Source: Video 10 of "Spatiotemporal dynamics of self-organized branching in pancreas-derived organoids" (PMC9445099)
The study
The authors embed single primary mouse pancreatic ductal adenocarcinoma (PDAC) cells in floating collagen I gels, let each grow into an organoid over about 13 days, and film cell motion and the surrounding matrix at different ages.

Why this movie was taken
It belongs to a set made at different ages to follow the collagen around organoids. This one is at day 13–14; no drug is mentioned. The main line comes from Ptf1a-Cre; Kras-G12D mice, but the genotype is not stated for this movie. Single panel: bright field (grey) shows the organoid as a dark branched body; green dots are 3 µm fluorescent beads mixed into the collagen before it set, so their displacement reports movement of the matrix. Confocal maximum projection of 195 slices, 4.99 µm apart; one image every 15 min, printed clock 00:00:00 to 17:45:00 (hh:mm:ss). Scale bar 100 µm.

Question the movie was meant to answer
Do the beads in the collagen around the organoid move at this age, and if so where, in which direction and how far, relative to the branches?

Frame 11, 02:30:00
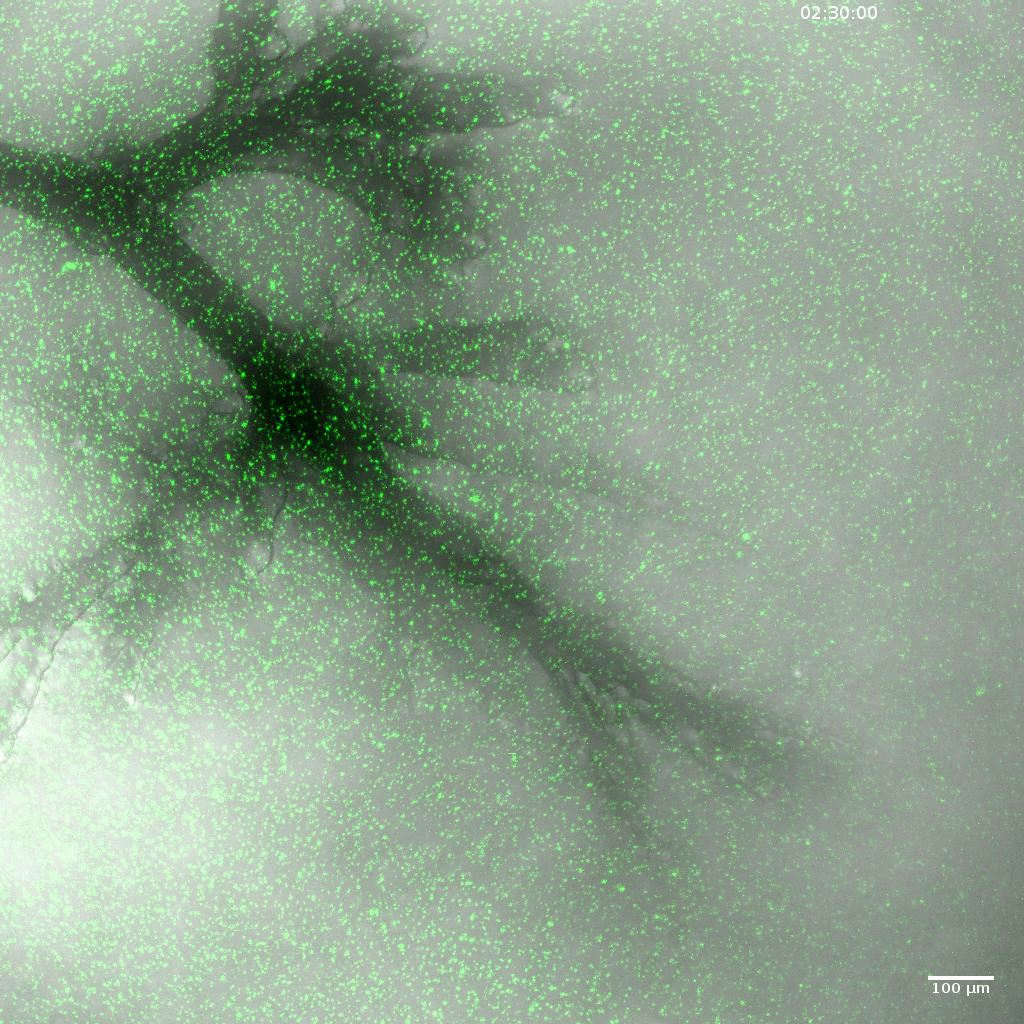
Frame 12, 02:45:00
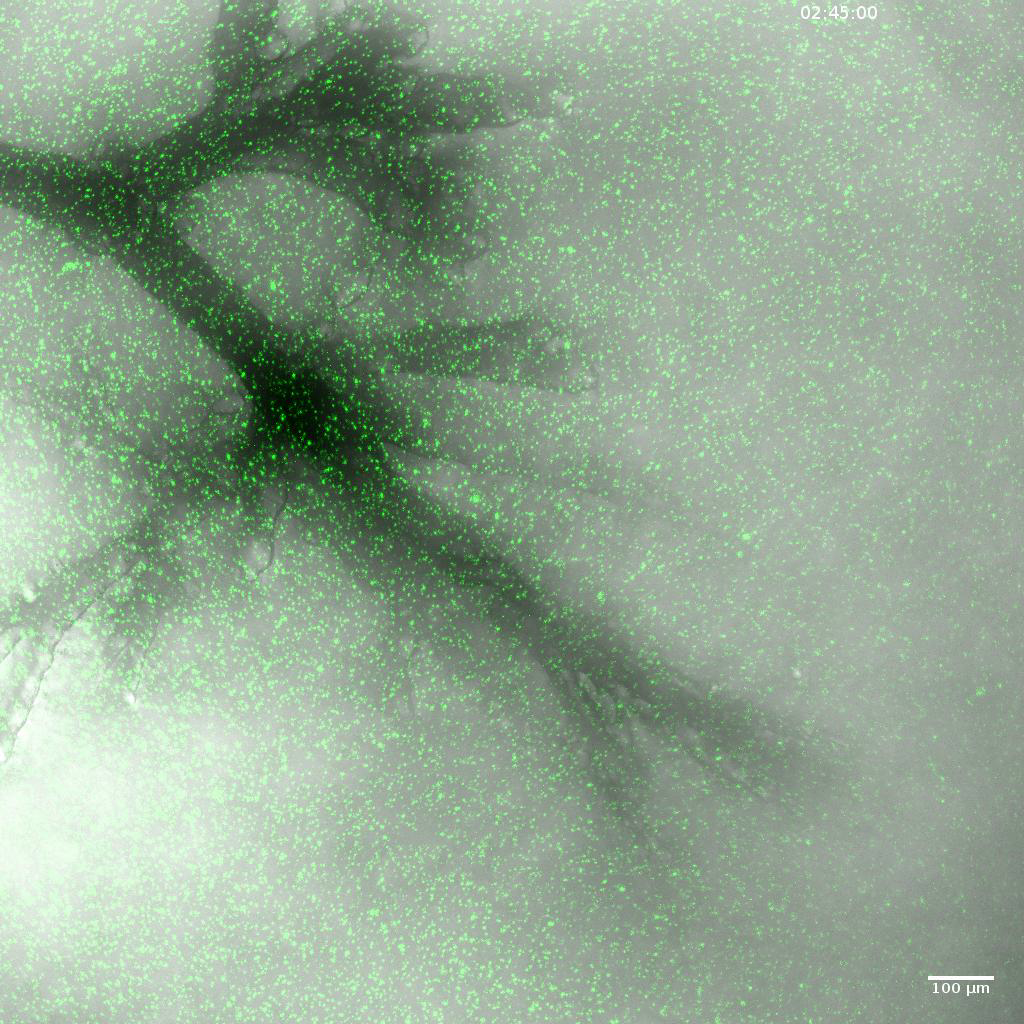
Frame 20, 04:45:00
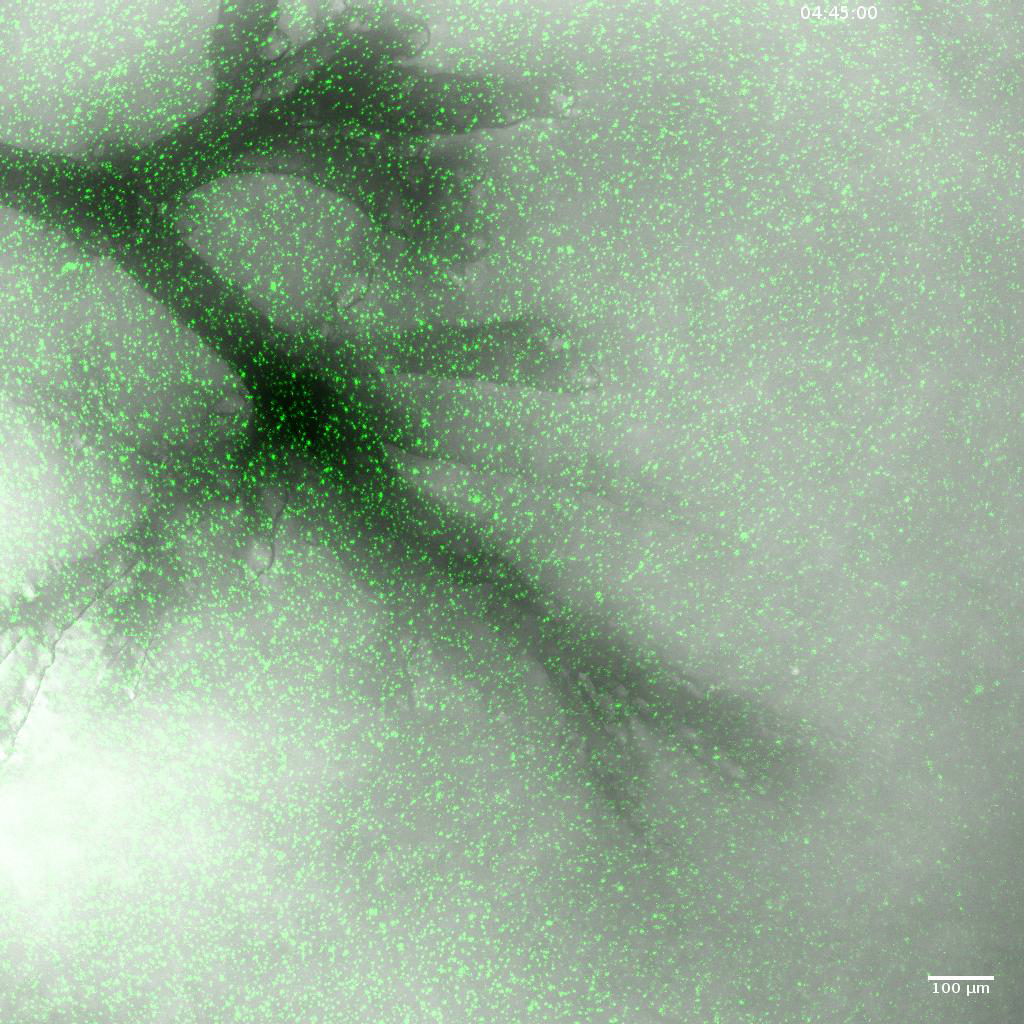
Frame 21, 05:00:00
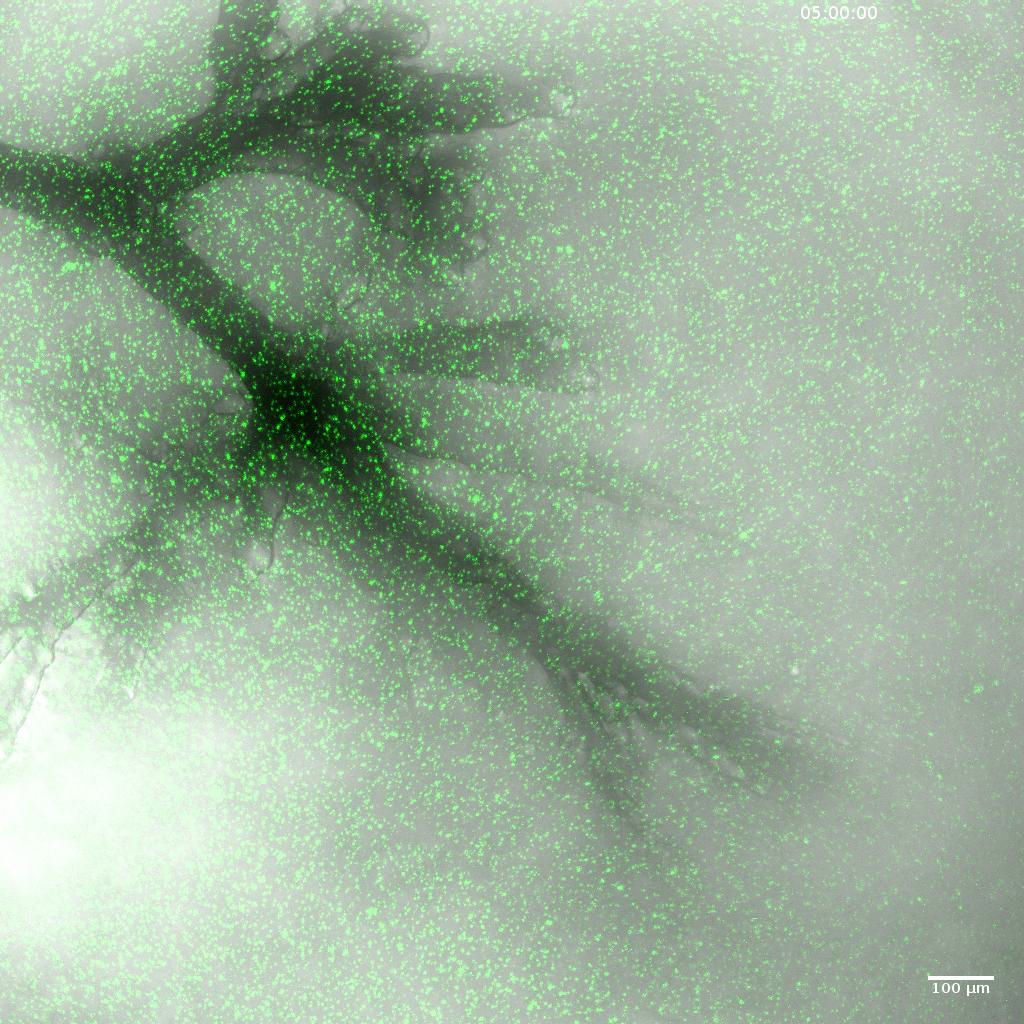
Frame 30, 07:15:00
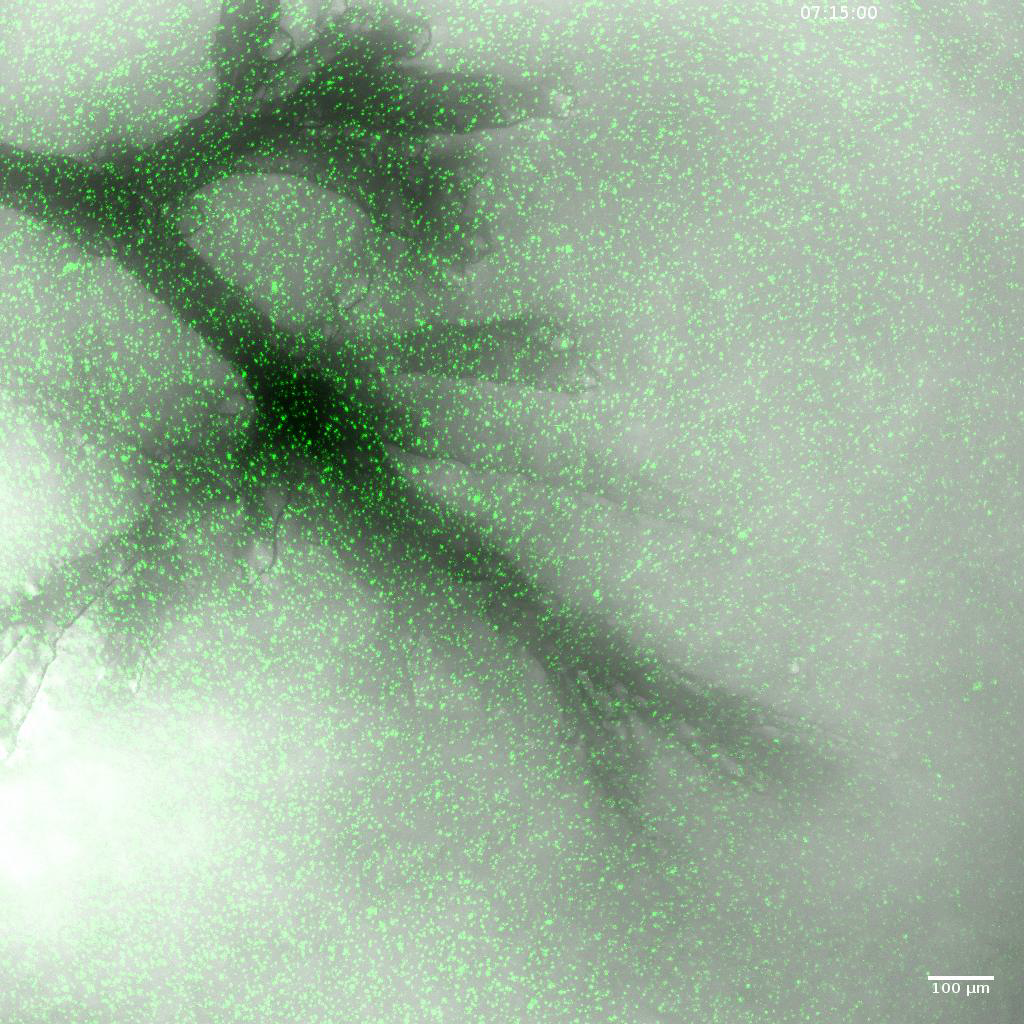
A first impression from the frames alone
A mature, branched organoid keeps drawing in its collagen for about 15 h without slowing, perhaps speeding up late. Seen in frames: after the early shared slide ends, beads on opposite sides of the tree move toward each other. Measured shortening along the trunk-to-distal direction is about 0.1–0.3% per roughly two-hour interval at first, then about 0.3% and nearly 0.4% in the last two intervals. Established knowledge: a passively settling or relaxing gel should decelerate. Inference: at an age described as thickening and lumen formation, the cells still maintain or raise net actomyosin traction, or the collagen keeps yielding under constant tension. These two differ: the first is an active cell change, the second matrix creep or plasticity. Evaporation or a temperature-driven gel change could mimic it.

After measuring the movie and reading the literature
Mature organoid steadily pulls in surrounding collagen
In one movie of a two-week-old branched pancreatic tumour organoid, the collagen on every measured side keeps moving slowly inward for about 14 hours without clearly speeding up or stopping, a contraction the source paper already reports and plots.

This is one organoid in one movie, and three tests that would fix the cause are missing: a cell-free bead gel filmed alongside, an acute myosin block and depth tracking.

What is seen is sustained convergence. After the start-up slide, 209 of 209 windows away from the core move inward in both halves of the remaining movie, on the right, below, left and above, and 13 of 13 hourly steps around the tree are inward. The approach reaches about 10-12 um on the right in 13.75 h. The measurement recovers imposed shrinkage of similar size.

The late rise is not there. Only 79 of 209 windows are faster in the second half, and the last two trunk-to-distal intervals are ordinary. The reader's low early value lies in frames 9-17, just after the slide.

'Without slowing' holds approximately. Thirds of the movie give equal rates by windows and by linked beads, and a power law gives an exponent near 1. But halves show a 10 % decline around the tree by windows and about 20-25 % by linked beads, the far right fades, and the bottom rises slightly. Any drift is small and method-dependent. The methods also disagree in size, and on the right side too few beads could be linked to confirm the window strain.

Cells are the likely cause, by inference. Strain is concentrated around the tree and arm tips. Video 9 reads zero for about 16 h, then contracts at 0.40 % per hour without a trend, so filming a bead gel need not shrink it. Video 8 shows a mounting transient that decays within about three hours. In the paper, cell-free gels keep their size and a Rock inhibitor given from day 0 largely prevents shrinkage, while collagen cages survive lysis. None of this separates continued pulling from creep under constant tension, and the premise that a passive gel must slow is too simple, since loaded gels can pass through a minimum creep rate (abstract).

The paper already contains the result: it reports a strain field in the lumen phase, and Fig. 2b plots squared bead displacement curving upward for what looks like this same tree. Mammary organoids show steadily accumulating bead displacement and late gel contraction. What is left is a rate for a single organoid, which is ordinary. I score it low.

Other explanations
1. Settling or warming gel: explains the slide of frames 1-3 and the decaying start of Video 8, but not 14 h of nearly constant strain. A slow component could contribute to the 10-25 % decline seen in some measures. About 5 % as main cause.
2. Evaporation or osmotic shrinkage: expected to be broad; strain is local, and cell-free gels keep their size, though not measured under the microscope. About 4 %.
3. Tilt, z motion or depth mixing in a 975 um projection: 2 % from tilt alone needs about 11 degrees (inference) and would lie along one axis, whereas strain is biaxial and local. Cannot be excluded without z and may bias size. About 6 %.
4. Pull by tissue outside the view or whole-gel contraction: the tree leaves the frame, so part of the field may come from outside. About 5 %.
Within the cell account, steady traction with creep and rising traction with stiffening are not separable.

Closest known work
Nearest: PMC9445099 (source, opened): same contraction, apparently same organoid, plotted in Fig. 2b. Left as new: only a strain rate and its near-constancy in one movie.
PMC8115695 (opened): human mammary organoids; cumulative bead displacement toward branches rises steadily (their Fig. 1h), ROCK inhibition stops it, collagen deforms plastically. Differs: other tissue, elongation phase, contraction-relaxation cycles; here no hourly reversal, though shorter cycles were not tested.
PMC4582177 (opened): mature mammary structures contract floating gels from about day 12; no bead field.
PMC12366776 (opened): PDAC organoids keep contracting collagen droplets beyond day 6; droplet size, not bead strain.
PMC11269295 (opened): lumen formation with myosin drugs; passages read give no matrix strain.
PMC5635002, PMC10933735 (abstracts only): irreversible collagen remodelling by traction; gel creep with decelerating, minimum-rate and accelerating regimes.

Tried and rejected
Whole-image correlation gives near-zero shifts and no strain. First pair graph joined disconnected frame sets and zigzags; redone in a check. Second-half regional increase comes from counting slow frames 9-17 in the first half. My earlier statement that linked beads and windows 'agree' across the field was too strong: the first linked set covered only the left and centre; relinking with dimmer beads gave few on the right (7-103 per interval) and lower rates there, -0.01 +/- 0.03 against -0.14 +/- 0.015 %/h for windows, so the right-side strain rests on windows alone. Lower-fork tip retraction (about 14,14 px against 5,7 px for beads) dropped because template match fell to 0.49. A check returned no output; rerun as a check. Searches: checks.

